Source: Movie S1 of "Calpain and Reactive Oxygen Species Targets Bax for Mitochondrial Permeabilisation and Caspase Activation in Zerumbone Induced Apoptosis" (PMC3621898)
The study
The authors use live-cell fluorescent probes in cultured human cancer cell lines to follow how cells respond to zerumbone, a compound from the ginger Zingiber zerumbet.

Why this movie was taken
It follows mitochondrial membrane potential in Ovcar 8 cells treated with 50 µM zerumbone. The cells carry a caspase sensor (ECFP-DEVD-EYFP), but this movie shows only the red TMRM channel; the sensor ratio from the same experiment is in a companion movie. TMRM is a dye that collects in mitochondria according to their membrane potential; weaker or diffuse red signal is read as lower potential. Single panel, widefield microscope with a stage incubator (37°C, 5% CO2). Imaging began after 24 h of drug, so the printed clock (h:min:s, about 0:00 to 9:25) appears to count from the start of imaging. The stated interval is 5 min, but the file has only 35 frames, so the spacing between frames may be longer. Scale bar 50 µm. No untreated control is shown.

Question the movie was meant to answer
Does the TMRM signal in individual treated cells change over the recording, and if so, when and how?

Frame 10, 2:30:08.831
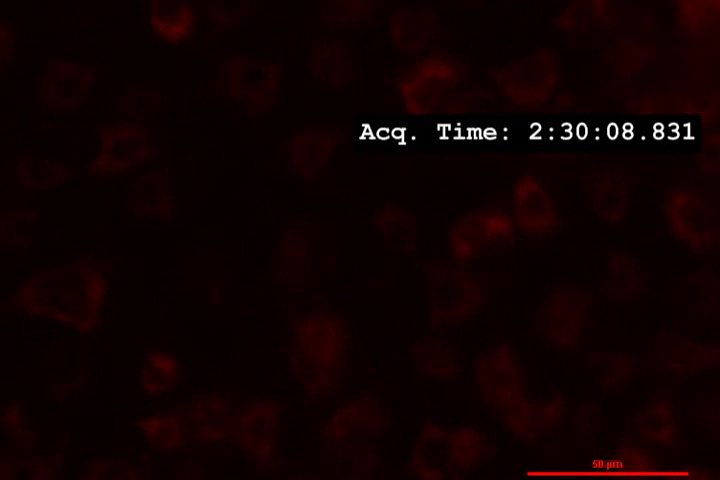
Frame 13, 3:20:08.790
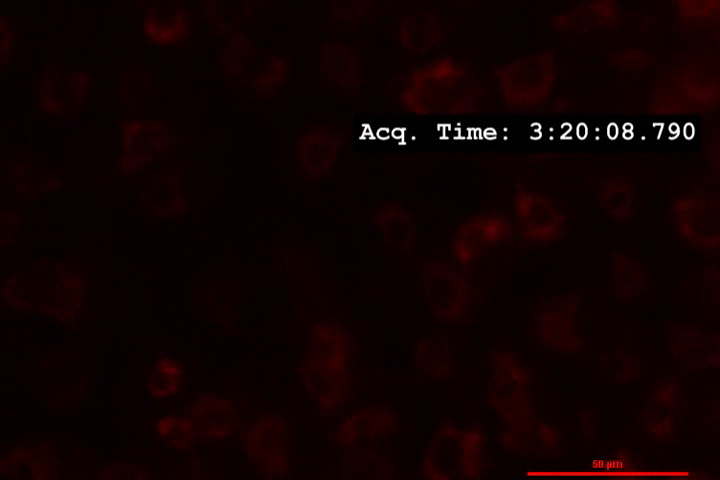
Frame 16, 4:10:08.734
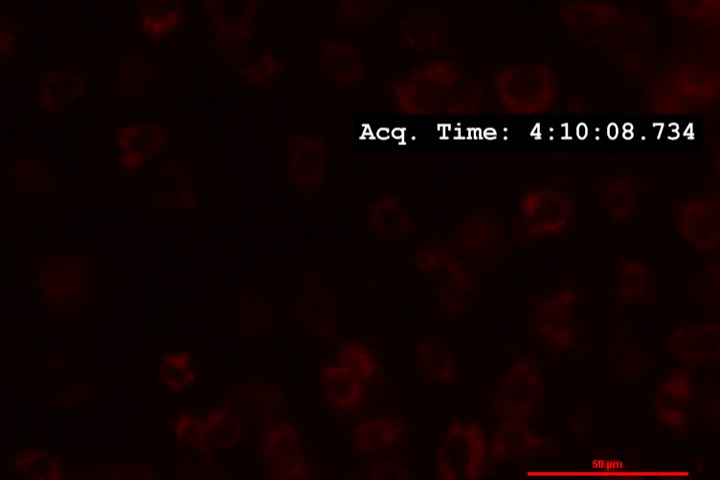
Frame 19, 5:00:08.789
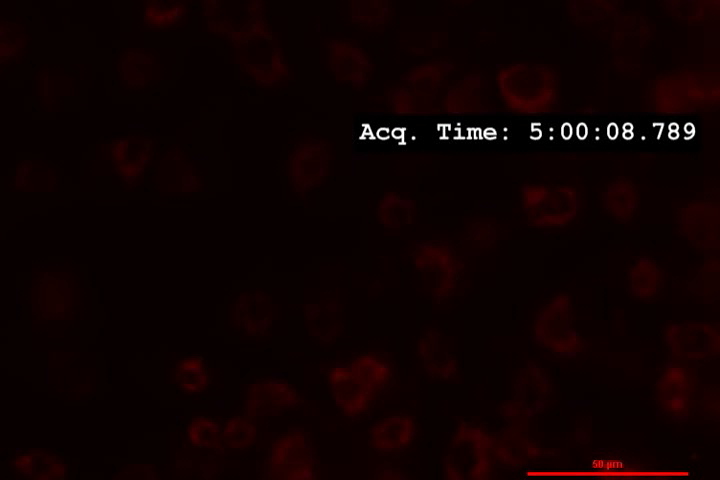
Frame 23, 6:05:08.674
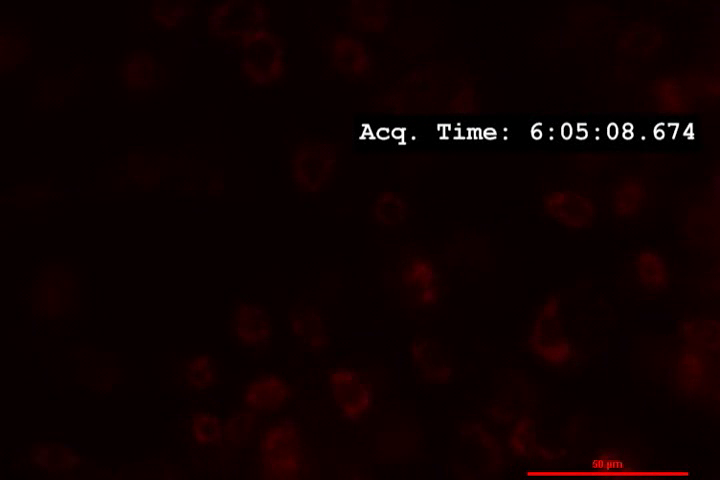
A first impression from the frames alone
Potential is lost by two time courses, one abrupt with caspase activation and one slow ahead of it. Seen: some cells lose their mitochondrial pattern in one 15-20 min step (2:10-2:30, 3:50-4:10, 5:15-5:30, 8:20-8:35), while others fade over an hour or more. The notes report that abrupt losses share a frame with the caspase-ratio rise, and slow ones precede it by over an hour. Established: outer-membrane permeabilisation is typically rapid and releases cytochrome c. Inference: identical cells in one dish may fail by different routes, for example permeabilisation in some and respiratory failure or proton leak in others. Flattening and defocus could imitate part of the slow class.

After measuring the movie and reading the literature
Dying cells lose mitochondrial charge fast or slowly
In one drug-treated dish, five of thirteen followed cancer cells lost their mitochondrial dye pattern within a single 15-20 minute frame as the death enzymes switched on, while five others clearly lost it over more than an hour, four of them with the enzymes switching on 44 to 117 minutes after the half-way point.

What is missing comes first: there is one field, no untreated control, no cytochrome c marker, no blind cell sampling, and frames are thinned to 15-20 min. Cause, and whether there are two classes or a continuum, cannot be settled here.

The companion sensor movie shows the same field with the same clock, and the channels register to within a few pixels, so the order of potential loss and caspase activation can be read cell by cell in thirteen hand-picked cells.

In five, a bright perinuclear pattern persists until one frame, then collapses as the sensor turns green: 68-100% of the amplitude goes in one step, with the ratio rise in the same frame (four) or the next (one). In five others, the ring dims and spreads over 81-112 min; four have a timed caspase rise, 44-117 min after half-loss. Two more, including the spindle cell, have longer lags, but their dye rings do not centre on the sensor nucleus, so I set them aside. One cell is intermediate.

Several measurements weaken the first reader's wording. 'Over an hour ahead' holds in three of four secure cells by half-loss but two of four by near-complete texture loss; the angular cell fails both. By intensity, two of the four still hold about half their maximum just before the rise, leaving one cell near its floor by both measures for over an hour. One abrupt cell slips before collapsing. One abrupt cell was re-anchored after its first window caught a neighbour. Defocus and bleaching remain poor explanations for the secure slow cells: sensor detail sharpens in three of the four timed cells and is flat in the other, and a neighbouring cell brightens.

The caspase rise is abrupt in both groups. I infer, without a test, a shared final step, probably outer-membrane permeabilisation, reached from polarised or already declining mitochondria. Early permeabilisation with delayed caspases fits too.

The paper states that TMRM loss precedes caspase activation by 5-15 min. That fits the abrupt cells; by half-loss all four timed slow cells exceed it. It neither describes nor plots a slow group in what I read. The nearest opened work, PMC5520905, shows depolarisation coinciding with cytochrome c release in single cells. Dissociation of the two is also known (PMC2363852). The same lab's 'sudden' and 'gradual' groups are drugs, not cells (PMC3103529). What is left is the coexistence of both time courses in one dish: a new case of a known kind, worth re-analysing at the full 5 min rate.

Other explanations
(1) Early or partial permeabilisation with delayed caspases. For: the lag itself; minority permeabilisation is known (PMC4352766, abstract only). Against: nothing measured here. Needs cytochrome c imaging. About 0.2.
(2) One continuous spread of loss rates. For: G2 intermediate, F slips before collapsing, E and P fit to 43-52 min. Against: largest steps leave a gap (0.26-0.36 versus 0.68-1.0) broken only by G2. No bimodality test was possible. About 0.25.
(3) Flattening, defocus, bleaching, dye efflux or plasma-membrane depolarisation. For: widefield, compressed 8-bit video, shape change. Against: sensor detail sharpens in A, M and S, a neighbour brightens, dye becomes diffuse over the nucleus. Efflux and plasma-membrane potential are untested. About 0.1 for secure cells, more for E and P.
(4) Wrong cell pairing in a crowded layer. For: E and P rings do not centre on the visible sensor nucleus. Against: A, K, M and S contours sit and move within their sensor outlines. Explains at most E and P.

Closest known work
Nearest opened: PMC5520905 (passages), HeLa single-cell TMRM with cytochrome c-GFP: depolarisation coincides with release, and glucose restores potential. Same as the abrupt cells; no slow fade ahead of caspases in the passages read.
PMC3621898 (opened): same movie, only a 5-15 min gap.
PMC3103529 (passages), same lab: Ovcar 8/MCF-7 caspase sensor plus TMRM; its 'sudden' and 'gradual' groups are drugs scored by population caspase activity, not cells scored by potential loss.
PMC2363852 (passages; abstract): photodynamic therapy, depolarisation dissociated from cytochrome c release; fractions of cells, not traces.
PMC6642130 (passages): potential falls within 5 min, population flow cytometry.
Abstract only, not opened: PMC2681411 (BH3 peptides lower potential without cytochrome c release), PMC7370041 (early and hours-later depolarisation with aspirin), PMC4352766.
Left as new: both time courses side by side in one dish, with slow cells exceeding the source's 5-15 min by half-loss timing (4 of 4 timed secure cells).

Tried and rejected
Not run or not possible: bimodality test (13 hand-picked cells, 15-20 min sampling), blind or exhaustive cell selection, full 5 min series, untreated control, second field, cytochrome c/BAX marker, inhibitors.
Whole-frame TMRM mean falls 16.4 to 9.9: cannot separate bleaching from cell loss. Automatic detection of ratio-positive objects: merging and movement prevented backward tracking.
Post-hoc changes: H was re-anchored after its first window overlapped a surviving neighbour and read as a 65 min loss with a 0.64 step; it is abrupt in a check and in the strip. The T event frame moved from 23 to 24 after the ratio trace. By the texture-threshold measure in a check, F (50 min) and B (35 min) also look longer than in the fits.
'live2' was not a stable control. An earlier draft called the angular cell the initially brightest; that is probably U. Ten literature searches found no paper with both time courses in one dish; weak evidence of absence.

